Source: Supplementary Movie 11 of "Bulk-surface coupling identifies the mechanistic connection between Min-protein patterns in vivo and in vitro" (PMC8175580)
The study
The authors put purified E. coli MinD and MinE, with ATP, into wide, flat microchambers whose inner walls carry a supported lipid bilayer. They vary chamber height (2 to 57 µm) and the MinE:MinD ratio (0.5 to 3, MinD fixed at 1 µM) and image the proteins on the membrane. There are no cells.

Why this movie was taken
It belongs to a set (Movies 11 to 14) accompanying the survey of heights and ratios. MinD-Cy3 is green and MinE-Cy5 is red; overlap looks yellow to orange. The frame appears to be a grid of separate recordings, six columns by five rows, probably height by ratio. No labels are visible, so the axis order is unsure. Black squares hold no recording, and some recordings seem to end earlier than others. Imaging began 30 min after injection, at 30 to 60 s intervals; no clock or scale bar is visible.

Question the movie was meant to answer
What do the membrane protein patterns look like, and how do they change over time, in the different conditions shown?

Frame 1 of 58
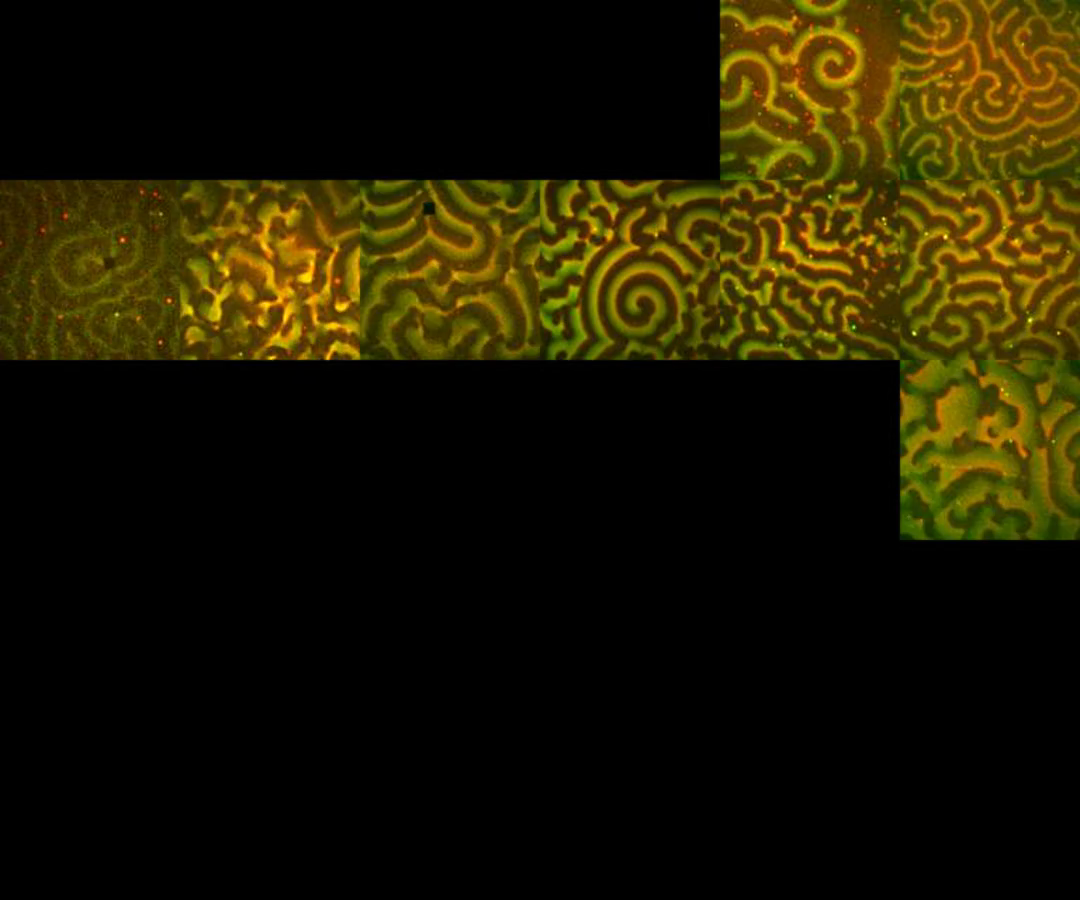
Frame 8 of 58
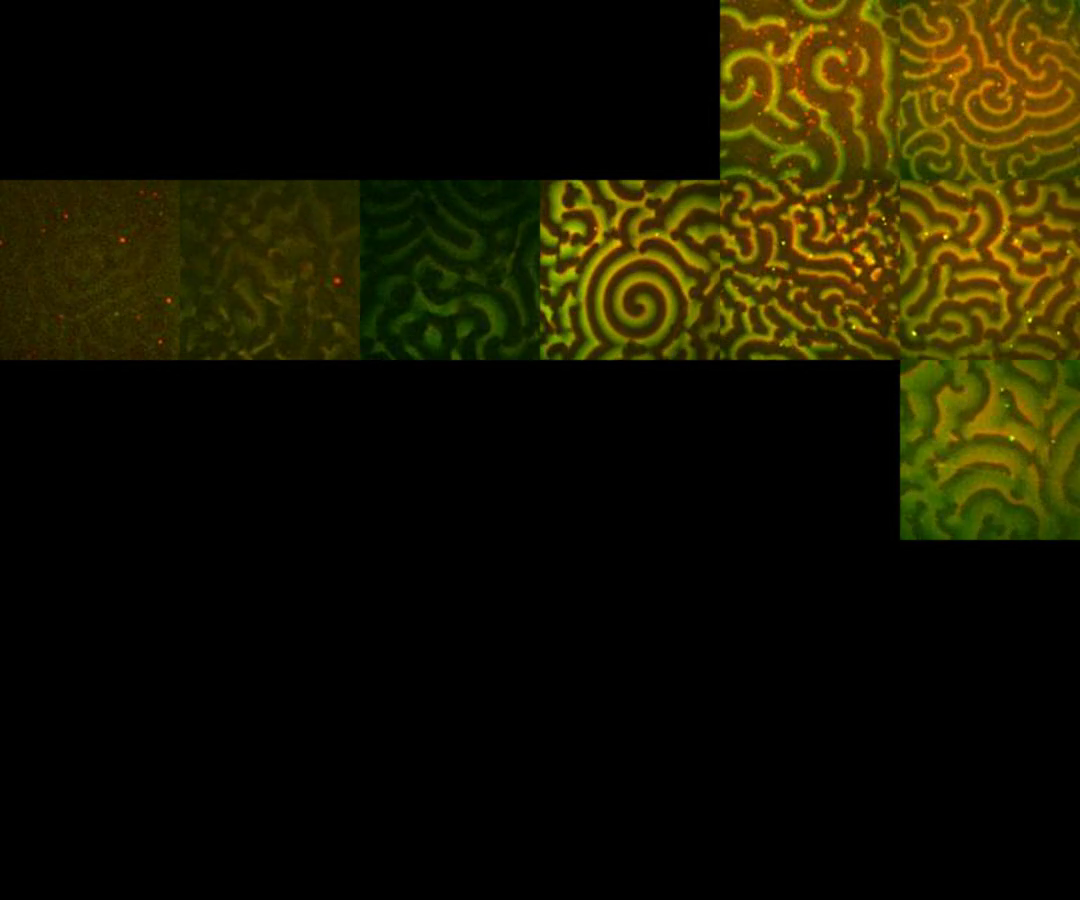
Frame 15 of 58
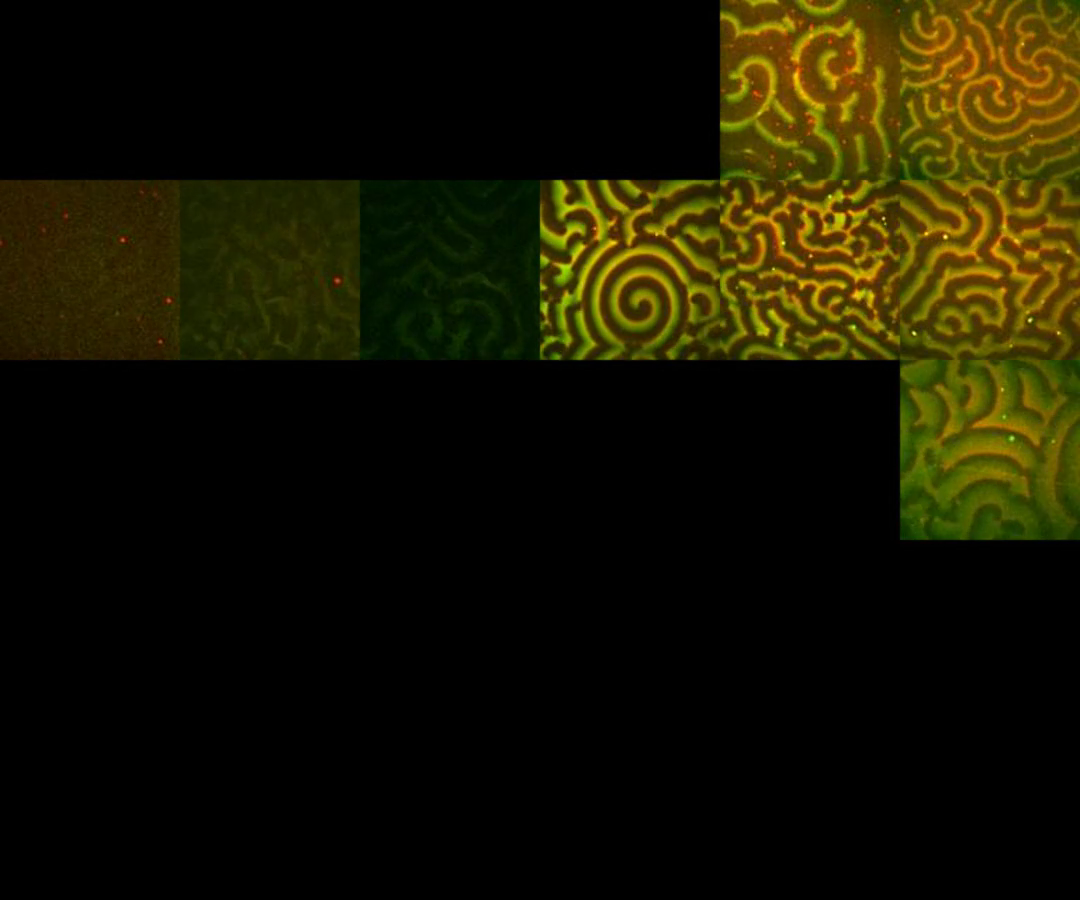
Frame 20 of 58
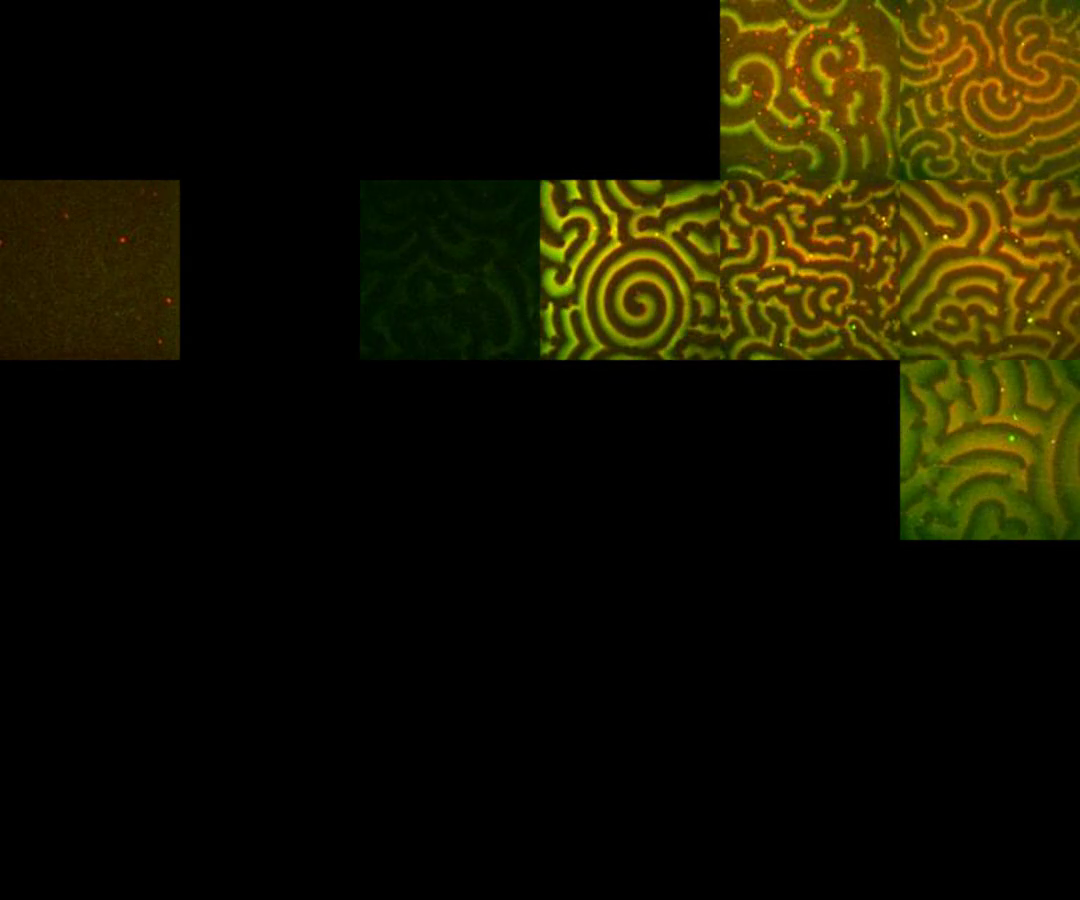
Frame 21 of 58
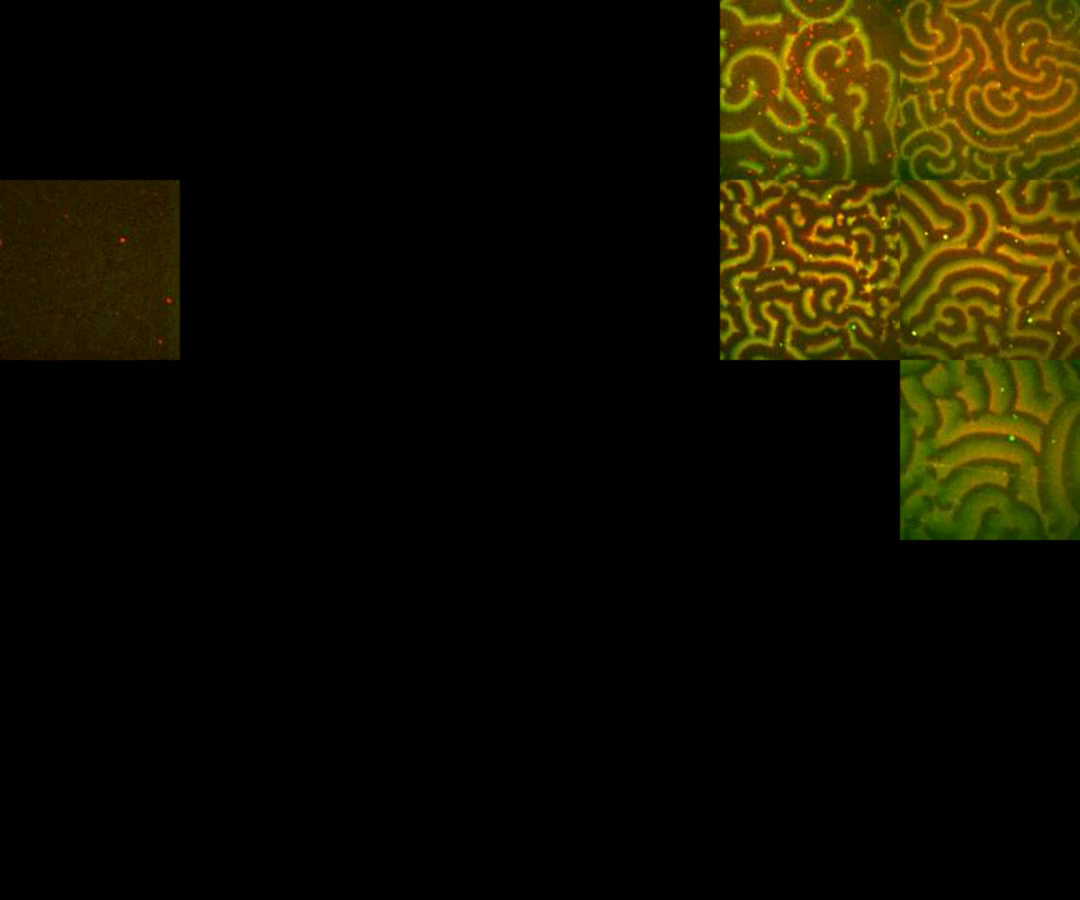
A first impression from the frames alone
The same rotating layout takes ever more frames to return, while the bands narrow slightly. Seen and noted: the hook-arch-arc sequence keeps its order and place, but the layout returns after just under four frames early on, about five mid-movie, and six to seven at the end. Bands narrow slightly while average MinD-Cy3 does not fall. Inference: the cycle slows through falling ATP, loss of active MinD or MinE, or bilayer ageing, while the wave geometry survives. This matters because chambers are compared as if each condition were stationary. Sparse sampling is the main caveat: with hidden turns, the real slowing would be much smaller.

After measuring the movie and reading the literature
Min protein waves slow as recording goes on
In one chamber, purified Min protein waves take steadily more frames to repeat while their spacing hardly changes, and of nine recordings in three movies (this one included) where the rhythm could be read safely, seven lengthen and two do not; the cause is untested.

The observation is real. In the looser-spiral chamber (E:D 3, 25 um by the layout of Supplementary Fig. 9) the return period grows smoothly from 3.6 to 6.7 frames in MinD and equally in MinE. Bands narrow by about 8%, spacing changes by about 3%, and mean MinD signal rises slightly. The layout is similar from turn to turn, not identical.

The main doubt is sparse sampling. MinD attaches first and MinE follows (established knowledge), and here MinE trails MinD by 18-19 degrees throughout, so the waves are not running backwards through aliasing. A whole extra turn per frame would keep that order and shrink the slowing to about 11%. It needs waves near 1 um/s at 60 s per frame. No fast movie at this ratio exists among those opened, and a jitter test was inconclusive, so this is unlikely but not excluded.

Is slowing general? With one fixed rule over Movies 11-13, 9 of 28 recordings could be scored; 7 of 9 lengthen by 1.2 to 1.6 times, while two 57 um chambers at low ratio stay steady. Two of the seven may be the same recording. Movie 1, at one minute per frame, adds three lengthening panels of three, possibly overlapping. So slowing is frequent in the scorable recordings and not universal. The cause is untested. An ATP-regeneration system makes ATP exhaustion less likely; protein loss, light damage and membrane ageing are open, and some lengthening tiles also fade strongly.

A second reading is weaker than I first judged. In five of nine Movie 11 tiles, and two in Movie 13, MinE seems to precede MinD, as expected if waves advance more than half a cycle per frame. But the only fast movie, Movie 9 at 1:1 and 51 um, gives 18-19 frames, about 3 min if frames are 10 s apart (inferred from the 350 s kymograph), close to the apparent 2.6-2.8 min at 57 um and unlike the corrected 1.6 min. It is another preparation. A spiral-core test did not separate control from suspect tiles. I put this at even odds; whether published travelling-wave periods are affected is unresolved.

The source shows slowing without comment in its Fig. 1C kymographs and gives one period per condition in Supplementary Fig. 10; Figs 2-4 do not address it. PMC9883515 states that waves in a no-flow control slowed during the experiment. What remains new is the measured curve at nearly fixed spacing and the count across chambers: a new case of a known kind.

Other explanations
(1) One whole hidden turn per frame, slowing only about 11%: about 17%; keeps the protein order; timing-jitter test inconclusive. (2) Reversed aliasing in this tile: under 3%; MinE trails MinD in all strong pixels. (3) Frame interval drifting during the recording: about 5%; it would need a smooth shortening, and Movie 1, stamped 1 min per frame, also slows. (4) Bleaching or display scaling: does not move a temporal peak; mean green rises here. But some other lengthening tiles fade strongly (E2/H6 mean green 86 to 16 in Movie 12), so light or protein loss may contribute there. Causes, all untested, my inference: protein loss or photodamage about 50%, ATP about 15%, membrane ageing or other the rest.

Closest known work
PMC9883515 (opened, passages): in a no-flow control at initial E:D 3, 'slowing down of the wave crest was observed', less than with flow; 15 s imaging. Same: MinD-Cy3/MinE-Cy5 waves slowing with time. Differs: flow channel, no period-versus-time curve in the passages read. Left as new: a measured period curve at nearly fixed spacing, and the count across chambers. PMC8175580 (source, opened): slowing visible in kymographs, unremarked. PMC8155659, PMC5473585, PMC7842281: search hits only, not opened. Four searches gave no paper on temporal aliasing of Min waves.

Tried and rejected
Timing jitter shared by sibling tiles: first version r = -0.64 for the E3 pair but 0.70 for tiles that need not share timing; local version |r| 0.30 or less, mostly within the shift null. Spiral-core test (should run outward): the correctly ordered control E3/H25 gave only 43 of 85 cores outward and reversed tiles gave similar mixes (E1/H57 73 of 117, E2/H15 15 of 23), so it neither supports nor refutes aliasing. Apparent periods of reversed tiles were not used for slowing: if corrected by 1-f, three of five slow (E3/H57, E2/H15, E2/H25) and two speed up (E2/H57, E1/H57). E2/H2 has no coherent phase and E2/H8 sits near two frames per cycle. Windows of 10-24 frames hide periods above about 6-15 frames. Movie 12 E1/H25 (6.2 to 5.6 frames) and Movie 13 E1/H25 (3.4 to 6.2) hit the window limit and were not scored. Supplementary Fig. 10B was compared by eye; E2/H2 does not fit. One script returned nothing.

